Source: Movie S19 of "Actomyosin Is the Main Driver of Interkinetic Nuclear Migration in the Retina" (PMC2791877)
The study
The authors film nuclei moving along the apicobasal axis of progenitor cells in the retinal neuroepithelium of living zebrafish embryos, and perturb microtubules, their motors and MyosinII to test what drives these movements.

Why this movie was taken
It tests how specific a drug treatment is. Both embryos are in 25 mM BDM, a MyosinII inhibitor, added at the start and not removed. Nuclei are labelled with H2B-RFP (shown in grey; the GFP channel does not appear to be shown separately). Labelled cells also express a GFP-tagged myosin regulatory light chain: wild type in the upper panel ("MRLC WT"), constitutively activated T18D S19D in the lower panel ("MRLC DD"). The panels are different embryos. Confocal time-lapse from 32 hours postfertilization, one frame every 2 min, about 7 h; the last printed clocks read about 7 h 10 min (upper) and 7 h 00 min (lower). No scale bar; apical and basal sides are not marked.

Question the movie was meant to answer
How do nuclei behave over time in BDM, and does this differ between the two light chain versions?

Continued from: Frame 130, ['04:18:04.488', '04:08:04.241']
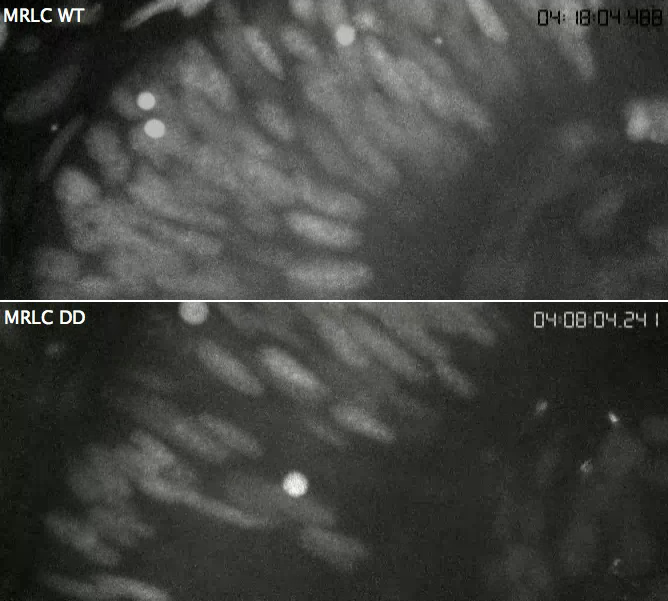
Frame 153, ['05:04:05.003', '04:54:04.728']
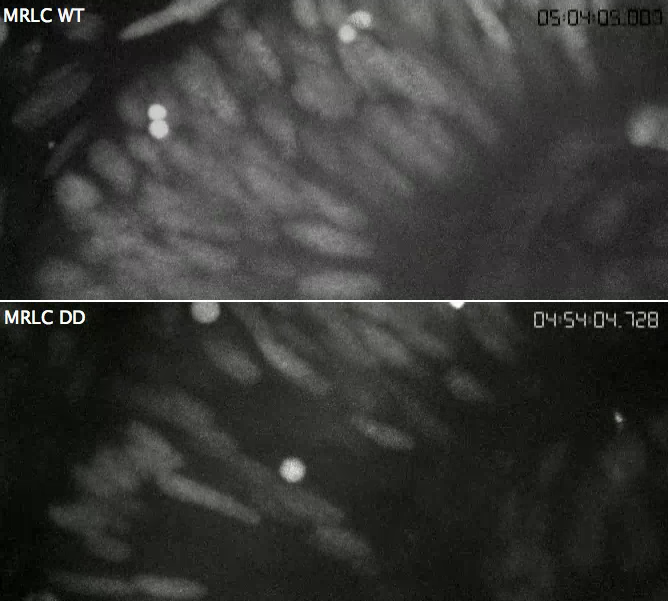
Progenitor nuclei in both retinas still make no sustained apical run after another 46 minutes in BDM, and no new mitotic plate is clear in either. Smaller movements differ: DD nuclei shift about 9% of a nuclear length in 10 min relative to their tissue and wild-type nuclei about 5%, consistent with partial rescue but also with more focus drift in the DD film.

In the DD retina, one mid-depth nucleus grows slender and trails a tapered apical extension by 4:46, while its basal end barely moves. It is probably being stretched between neighbours or overlapping another nucleus, not migrating. A more basal nucleus seems to fork at about 4:16-4:30, then reads as a single slender body, which suggests overlap and focus drift. It ends slightly farther basally, opposite to the run expected before mitosis. The dying cell's sphere creeps apically, but only about its own radius after tissue drift is removed, so crowding by neighbours is enough to explain it.

In the wild-type retina, the two apoptotic globules come into contact by 4:40 and stay together, which is more persistent than their earlier crowding and may mean an engulfing neighbour holds them. The nucleus that probably slipped out of mitosis stays large, rounded and apical. The lack of mitoses leaves few chances to see pre-mitotic migration.

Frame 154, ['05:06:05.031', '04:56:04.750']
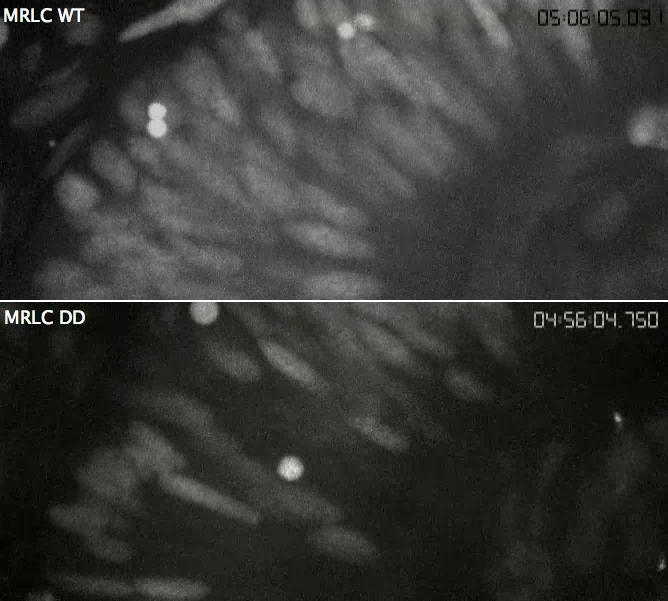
Progenitor nuclei in both retinas essentially hold their depths over these two minutes in BDM. Their small offsets are mixed in direction, there is no apical run, and no new mitotic chromatin is clear.

In the DD retina, the mid-depth nucleus with the tapered apical extension now reads as a shorter spindle, with a fainter strip of chromatin beyond its apical tip. Its basal end has barely moved, so the extension was more likely an overlapping neighbour seen at a slightly different focus than a nucleus being stretched. The dying cell's sphere shifts slightly apically, but another round body in the same retina moves in a similar direction, which fits shared tissue drift.

In the wild-type retina, the two apoptotic globules stay in contact and shift together by a small amount, consistent with debris held by a neighbour or simply carried by the tissue. Two minutes are too short to judge rescue of slow movements.

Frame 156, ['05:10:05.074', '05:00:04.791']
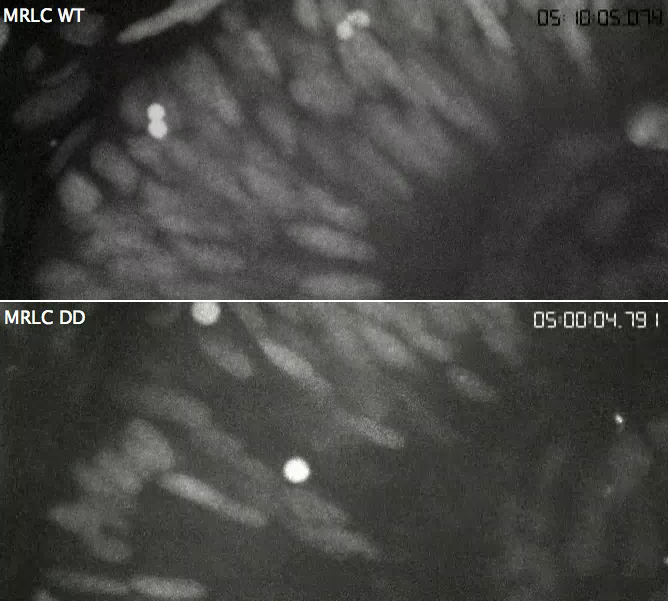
Progenitor nuclei in both retinas largely hold their depths over these four minutes in BDM, with no apical run and no new mitotic chromatin, so pre-mitotic migration is still not restored.

In the DD retina, the dying cell's sphere moves slightly basally, reversing its last small shift. The basal end of the slender nucleus beside it moves the same way by a similar amount, while nuclei farther along the epithelium shift slightly apically. Such small, reversible and locally shared offsets fit passive jostling or tissue drift better than active transport. A more basal nucleus looks longer and less separate from its neighbour, probably because the focal plane now cuts them differently. The background brightens along with the sphere, so this is not further chromatin compaction.

In the wild-type retina, the two apoptotic globules stay in contact, and another bright cluster deeper in the epithelium rearranges slightly. Debris there remains uncleared but is still being jostled, probably by its neighbours.

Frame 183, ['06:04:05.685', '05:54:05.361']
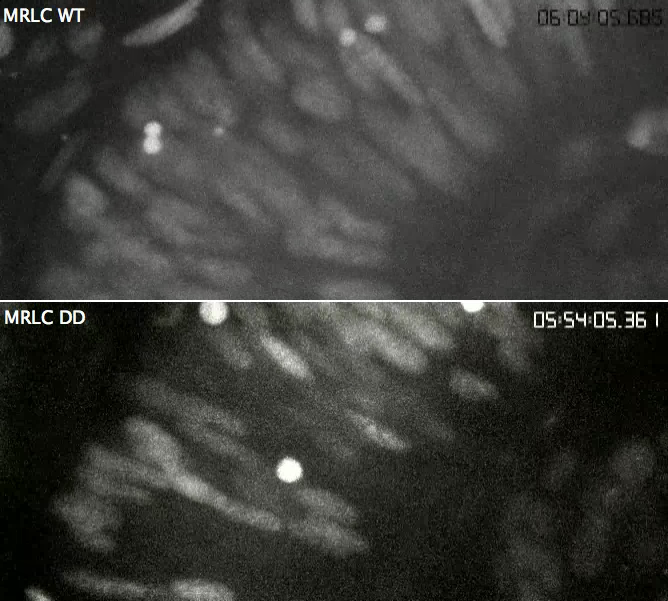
Progenitor nuclei in both retinas still make no apical run after another 54 minutes in BDM, and no new mitotic chromatin is clear, so there is little pre-mitotic migration to test. Small movements remain larger with active light chain, about 7% of a nuclear length in 10 min in the DD retina against 5% in the wild type.

In the DD retina, the slender mid-depth nucleus now appears continuous with a broader nucleus apical to it, while its basal end reaches slightly farther basally. As with the earlier pair, they are probably overlapping or pressed together along the cell axis. Two neighbouring nuclei lined up along that axis shift basally together by less than a nuclear length, which fits passive crowding or tissue drift. The dying cell's sphere stays compact and uncleared; the sharper contrast from 5:18 on that clock is an imaging change.

In the wild-type retina, the paired apoptotic globules remain in contact, but the other bright cluster separates into two smooth, dimmer globules by about 5:46. A small bright fragment appears basal to the pair by 5:56, either new debris or debris entering focus. Dying cells therefore persist in BDM, and some toxicity remains possible.

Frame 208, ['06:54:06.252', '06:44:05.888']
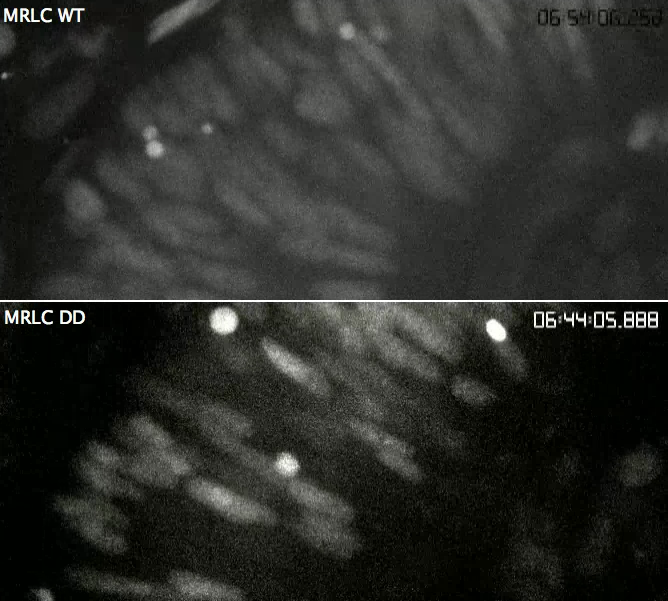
Progenitor nuclei in both retinas still make no apical run after another 50 minutes in BDM, and no new mitotic chromatin is clear. DD nuclei nevertheless keep shifting in place, about 7% of a nuclear length in 10 min, while wild-type nuclei have slowed to about 4%.

In the DD retina, the slender mid-depth nucleus gradually separates from the broader nucleus apical to it and reads as a shorter, distinct spindle by 6:44, supporting overlap rather than a stretched nucleus. A nucleus deeper in the epithelium looks broader at 6:10-6:28, then longer, and ends about half its length farther basally. That is opposite to a pre-mitotic run and could be passive crowding or a second nucleus entering focus. A compact, smooth oval body, probably dying-cell chromatin, comes fully into the field by about 5:58, moves basally until about 6:18, then partly reverses, as jostled debris would. The dying cell's sphere dims and partly recovers while staying near its depth, so it is not being steadily cleared.

In the wild-type retina, the apical globule of the pair shrinks and dims while its partner stays prominent, perhaps through degradation or loss of focus.

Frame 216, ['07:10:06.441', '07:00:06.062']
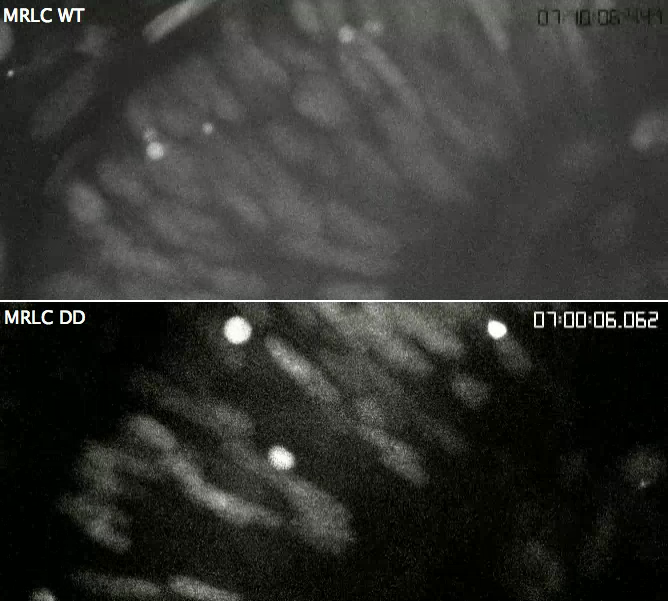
Movement persists among DD progenitor nuclei in BDM, but without a sustained apical run. The slender mid-depth nucleus becomes long and bent and rejoins the nucleus apical to it by about 6:50, while the two nuclei basal to the dying cell blur into one broad mass; both fit crowding or overlap. The dying cell's sphere shifts slightly apically while another round body moves basally by about its radius, so whole-tissue drift alone cannot explain these offsets.

Wild-type nuclei hold their depths, and the nucleus that probably slipped out of mitosis is still large, rounded and apical three hours later. The apical apoptotic globule fades to a remnant while its partner persists, favouring degradation, though loss of focus remains possible.

The two retinas began alike and now differ. Relative to their tissue, wild-type nuclei shift about 5% of a nuclear length in 10 min, less than half their first-hour value, whereas DD nuclei still shift about 7%. Active light chain may therefore preserve small interphase movements in BDM. Sparser labelling, noisier signal and focus drift could produce part of the difference. The lack of apical runs does not argue for toxicity, because few cells enter mitosis and BDM may block the motor downstream of light-chain activation.

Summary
Retinal progenitors span the neuroepithelium, and their nuclei normally move apically before dividing there. In BDM, nuclei in both embryos first shifted by about a tenth of their length in 10 min relative to their tissue. Wild-type nuclei then slowed to about 5%, whereas DD nuclei kept moving at 7-10%.

The drug did not stop all chromosome segregation. One apical DD progenitor separated its chromatin about 4 min into the first recording, and its daughters decondensed early in the second; one wild-type progenitor did so at about 22 min. Other wild-type cells stalled. A likely metaphase plate lost its compact form by about 0:58 without a visible sister. Two further cells held lobed chromatin rings for about one hour and three and three-quarter hours until they probably slipped out of mitosis, by 2:00 and 4:04. The last re-formed nucleus stayed large and apical to the end. A nearby nucleus fragmented from about 1:22, probably by apoptosis, and some of its debris persisted. In the DD retina, one mid-depth cell probably died from about 2:16. Neither retina showed a clear sustained apical run, and no new mitosis was clear after about 1:00.

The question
The movie answers this partly. With wild-type light chain, nuclei increasingly hold their place in BDM; the frames after about 1:30 show this best. With DD light chain, nuclei keep rearranging, including the pair that abuts and separates (2:42 to about 4:08) and the slender nucleus and its neighbours (4:54 to 7:00). The same measure in the paper's untreated film gives about 8% of a nuclear length in 10 min, close to the DD value. This suggests partial rescue of small nuclear movements, consistent with BDM acting through MyosinII. It does not show restored pre-mitotic migration: in the untreated film a marked nucleus runs about two nuclear lengths apically in roughly 20 min, and nothing like that is seen here. Noisier signal, focus drift, overlap and one embryo per condition leave the size of the difference uncertain; tracking single nuclei in 3D is needed.

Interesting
1. Wild-type progenitors stalled in mitosis, then probably slipped out undivided (about 0:14 to 4:04), whereas a nucleus in the untreated film goes from rounding to two bodies within about 20 min. Poor rounding without actomyosin tension could disturb the spindle, or BDM could act elsewhere; in heart muscle cells it also inhibits mitochondrial respiration (PMC4760411). I am fairly confident of the delay and moderately confident of slippage. Membrane, spindle and cyclin B reporters in 3D, plus another MyosinII inhibitor, would test it. Whether active light chain prevents the stall is open: the one DD cell seen dividing did so within minutes, but it was already in mitosis when filming began.

2. Clear mitoses became scarce after about 1:00 in both retinas. Progenitors may be delayed before mitosis, perhaps because of drug stress or because their nuclei do not reach the apical surface. Confidence is low, since only one plane is seen. Phospho-histone H3 counts and a cell-cycle reporter, with and without BDM, would test it.

3. Smooth chromatin globules persisted for hours in both retinas. Wild-type globules paired, shifted and partly faded, and the DD body crept about one nuclear length apically over roughly four hours without clearing. Engulfment by neighbours may be slow when MyosinII is inhibited. I am fairly confident of death and unsure about slow clearance. Annexin V or caspase reporters with membrane labelling, compared with untreated embryos, would test this and show whether active light chain alters clearance.

